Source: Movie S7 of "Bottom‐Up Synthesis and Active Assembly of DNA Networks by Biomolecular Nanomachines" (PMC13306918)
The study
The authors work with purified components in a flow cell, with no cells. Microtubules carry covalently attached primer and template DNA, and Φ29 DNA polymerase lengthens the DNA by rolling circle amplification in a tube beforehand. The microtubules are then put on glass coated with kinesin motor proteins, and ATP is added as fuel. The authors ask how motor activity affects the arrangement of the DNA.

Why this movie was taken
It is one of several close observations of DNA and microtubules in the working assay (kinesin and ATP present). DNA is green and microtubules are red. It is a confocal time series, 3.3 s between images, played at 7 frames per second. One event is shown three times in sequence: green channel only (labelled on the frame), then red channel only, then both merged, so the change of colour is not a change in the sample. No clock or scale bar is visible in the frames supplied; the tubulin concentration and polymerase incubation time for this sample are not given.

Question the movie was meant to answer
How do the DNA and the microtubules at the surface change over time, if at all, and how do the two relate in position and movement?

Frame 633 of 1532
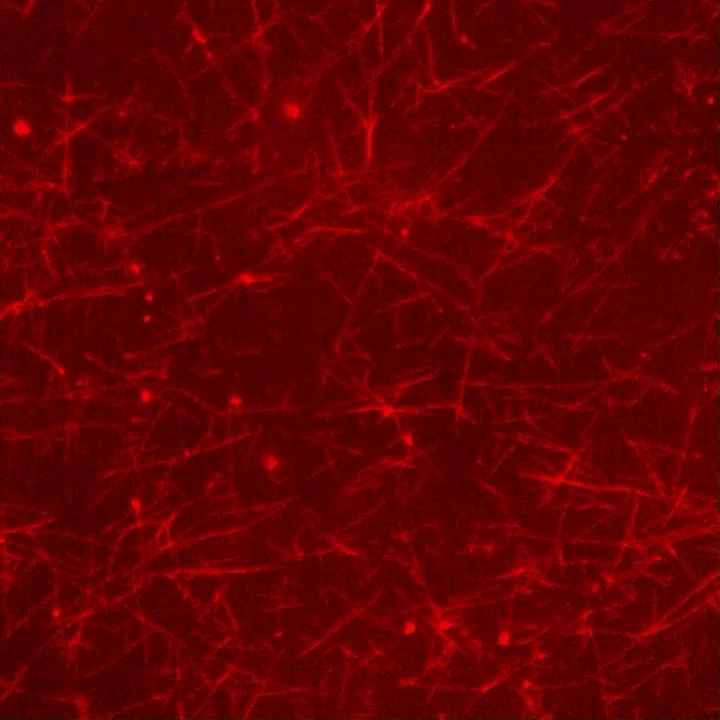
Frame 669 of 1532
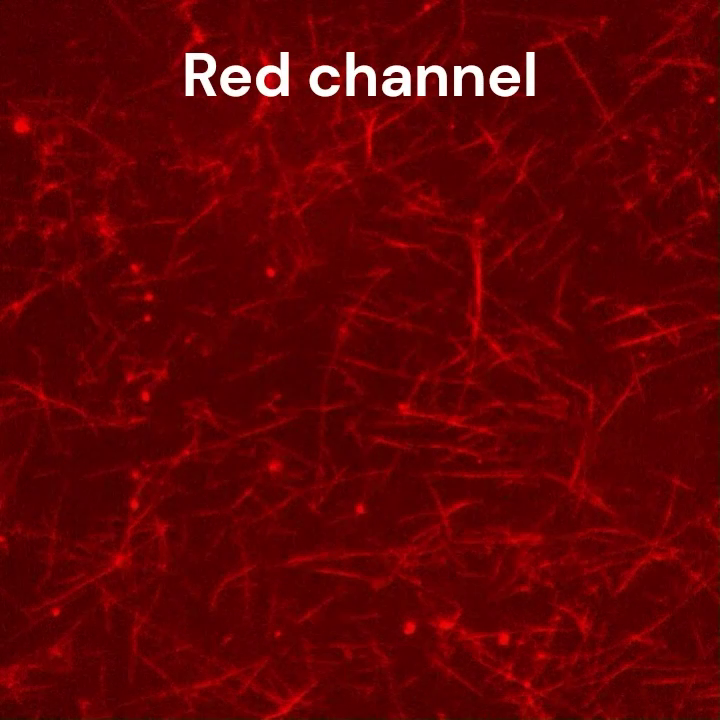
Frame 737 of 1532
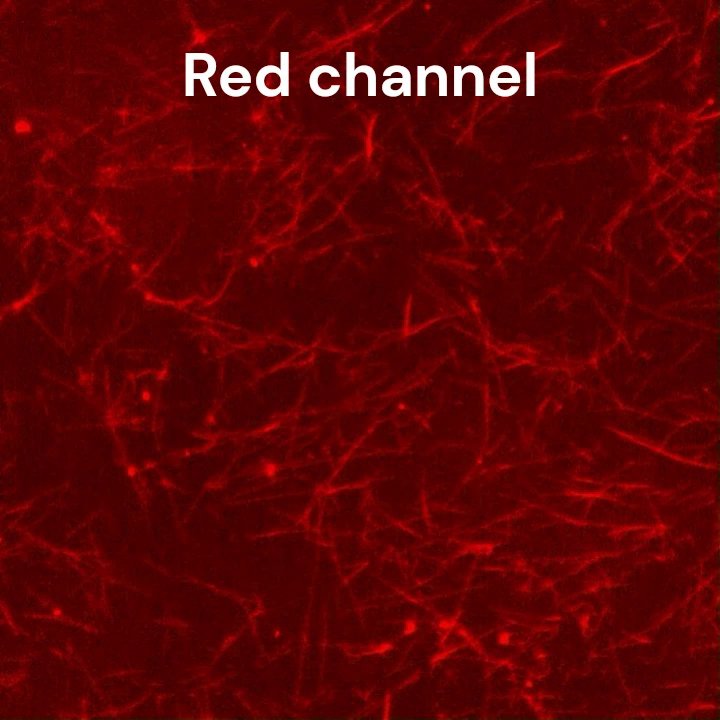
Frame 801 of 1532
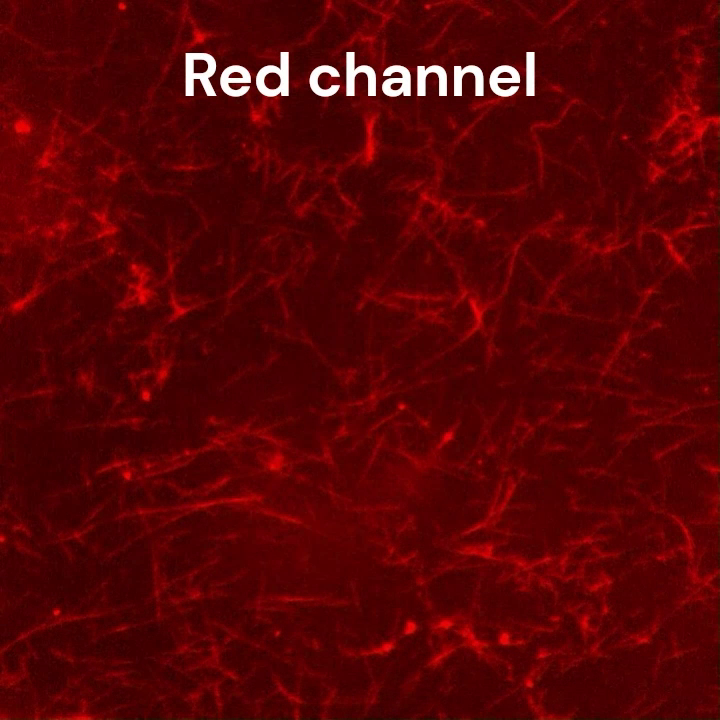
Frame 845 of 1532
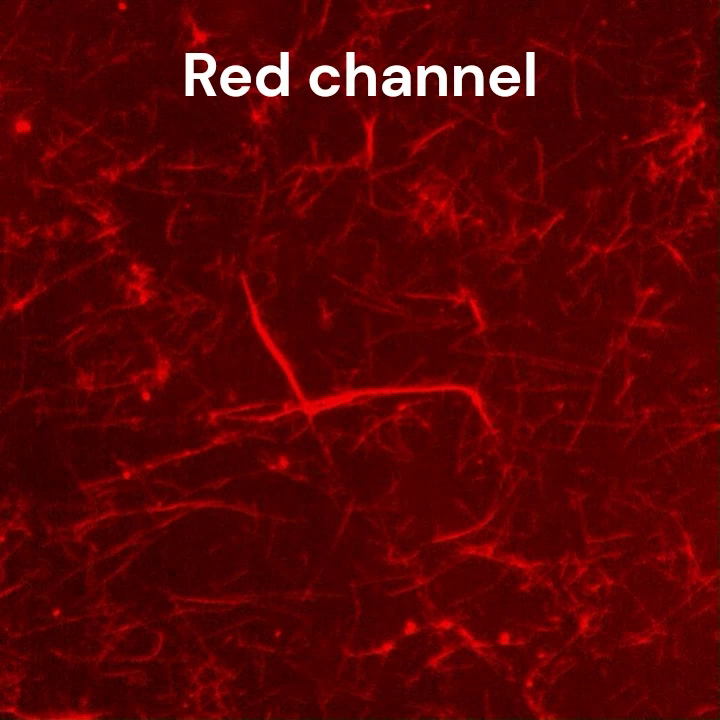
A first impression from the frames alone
Thin microtubules progressively arrest while new bundles are still driven. The mesh is rearranged extensively at 633-737, slows by about 801-897 and is almost static by 1029-1081. The notes estimate the signal replaced in 10 s falling from nearly half to about 3%. Yet the short lower-right bundle glides late, and the second and third bundles shift along their axes after docking (1438-1529). General ATP exhaustion therefore does not fit easily. DNA-mediated jamming is one explanation. A less obvious one is a load threshold: if many surface motors become inactive and hold filaments, thin filaments would stop while thick bundles that engage more working motors still move. Light damage could produce that state within the imaged field. The movie shows the dissociation but not its cause.

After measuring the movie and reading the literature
Gliding microtubules stick one by one
In one of four movies that could be tested, nearly all the motor-driven microtubules became stuck over about six minutes, mostly by going from gliding to stationary rather than by all slowing together, while a few pieces, thin as well as thick, still moved late.

The tests that would settle the cause, an unilluminated neighbouring field, matched DNA-free microtubules or DNase after arrest, are not in the material. What can be settled is what the microtubules did in this one field.

They stopped. With duplicate images removed, drift is half a pixel or less over about 350 s, and the share of bright filament pixels vacated in 10 s falls from 45% to 3%. Mostly they left the moving population rather than slowing in step: the static part of the image correlation rises from 0.29 to 0.83, and a uniform-slowing model fits worse in all five later windows, clearly at 697-826 and modestly at 892-943. The fit behaves correctly when speed is artificially doubled. Those still moving may slow too, by up to 2.7-fold. Plain exhaustion of the 10 mM ATP is unlikely but not formally excluded.

The proposed split between thin filaments and thick bundles does not hold. Three thin or short pieces still move late, one at 0.25-0.49 um/s. Of four bundles, only one measurably glides, for about 20 s, and then frays. Recent arrival may describe the late movers better, but I did not trace every mover's origin.

Arrest does not repeat: 0 of 3 testable movies (S1, S5, S6) show it over about ten minutes; S4 is confounded.

DNA tethering is slightly favoured. Late static filaments are enriched near DNA (51% against 21%), and the authors saw single microtubules stall on stretched DNA (Fig 5B). But DNA already present before stopping is clearly enriched only for the earliest stops, marginally for three later bins and not for the last; DNA-poor areas also arrest; and S5 and S6 have DNA without arrest. Pinning by inactive or light-damaged motors is nearly as likely: no oxygen scavenger is listed, one filament appears to part, and such pinning and breakage are known without DNA (PMC5175155). Against it, three movies of about ten minutes do not arrest, stable DNA does not dim, though light dose is unknown, and some late pieces still glide.

Figures 1-5, the main text and SI text do not report field-wide arrest; the paper calls microtubules largely unaffected by DNA. Pinning is well known, so what remains new is the time course in one DNA-bearing field. That arrest contributes to the flattening of skeletonized DNA area in Fig 2B is speculation.

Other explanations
1. Inactive or light-damaged motors pin filaments, about 38%. FOR: no oxygen scavenger in the listed buffers; arrest in DNA-poor areas; weak DNA link for late stops; one gliding filament seems to part and one bundle frays; green background falls 28%. AGAINST: S1, S5, S6 run about 10 min without arrest, though light dose is unknown; stable DNA structures do not dim (73.8 -> 93.6, partly saturated, scaling unknown); some newcomers glide on the exposed surface; radius correlation weak. 
2. The first reader's load threshold (thick bundles engage more working motors), about 6%. AGAINST: 3 thin or short late movers and only 1 of 4 bundles measurably gliding. FOR: that bundle did advance while most thin filaments had slowed. 
3. ATP exhaustion, about 4%. 10 mM ATP supplied; late steps overlap early speeds; uniform slowing fits worse. AGAINST dismissal: the mobile part may slow up to 2.7-fold and later spots are slower. 
4. Crowding or entanglement without DNA, about 5%, untested. 
5. Imaging artefact (drift, duplicates, focus), about 2%: duplicates removed, drift 0.5 px or less, contrast rises, objects move in late frames.

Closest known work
PMC13306918 (source, opened): same system; stalling of individual DNA-tethered microtubules is reported; a whole field arresting is not. 
PMC5175155 (opened by keyword), nearest outside paper: kinesin gliding without DNA; fraction of inactive motors may reach 50%, more pinned microtubules taken as a sign of inactive motors, breakage attributed to photodamage or inactive motors, split pieces glide at 270 against 480 nm/s. Same: pinning, splitting, slower fragments. Differs: no DNA, and no progressive field arrest in the passages returned. 
PMC12100704 (abstract seen; keyword search in text returned no match): bound analytes slow gliding. 
PMC6079095 (abstract only): DNA-linked swarming on kinesin. 
Left as new: only the time course of near-complete arrest in one DNA-bearing field, cause unknown.

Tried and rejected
Length of newly occupied segments as a speed readout: barely responds to doubling the lag and falls in the S1 control. Automatic spot tracking: seven tracks only. Fragment track before 1042 may hop between objects; only 1042-1063 used. Straight-line kymographs of bundles mostly uninformative. Centre-out light pattern: radius correlation 0.2-0.3 until about frame 805, then about 0 to -0.16; no clear support. The first report's "less than twofold" slowing came from 12-frame lags; 25-frame lags allow 2.7-fold, so it is withdrawn. Fifth opening re-opened S5 by mistake.

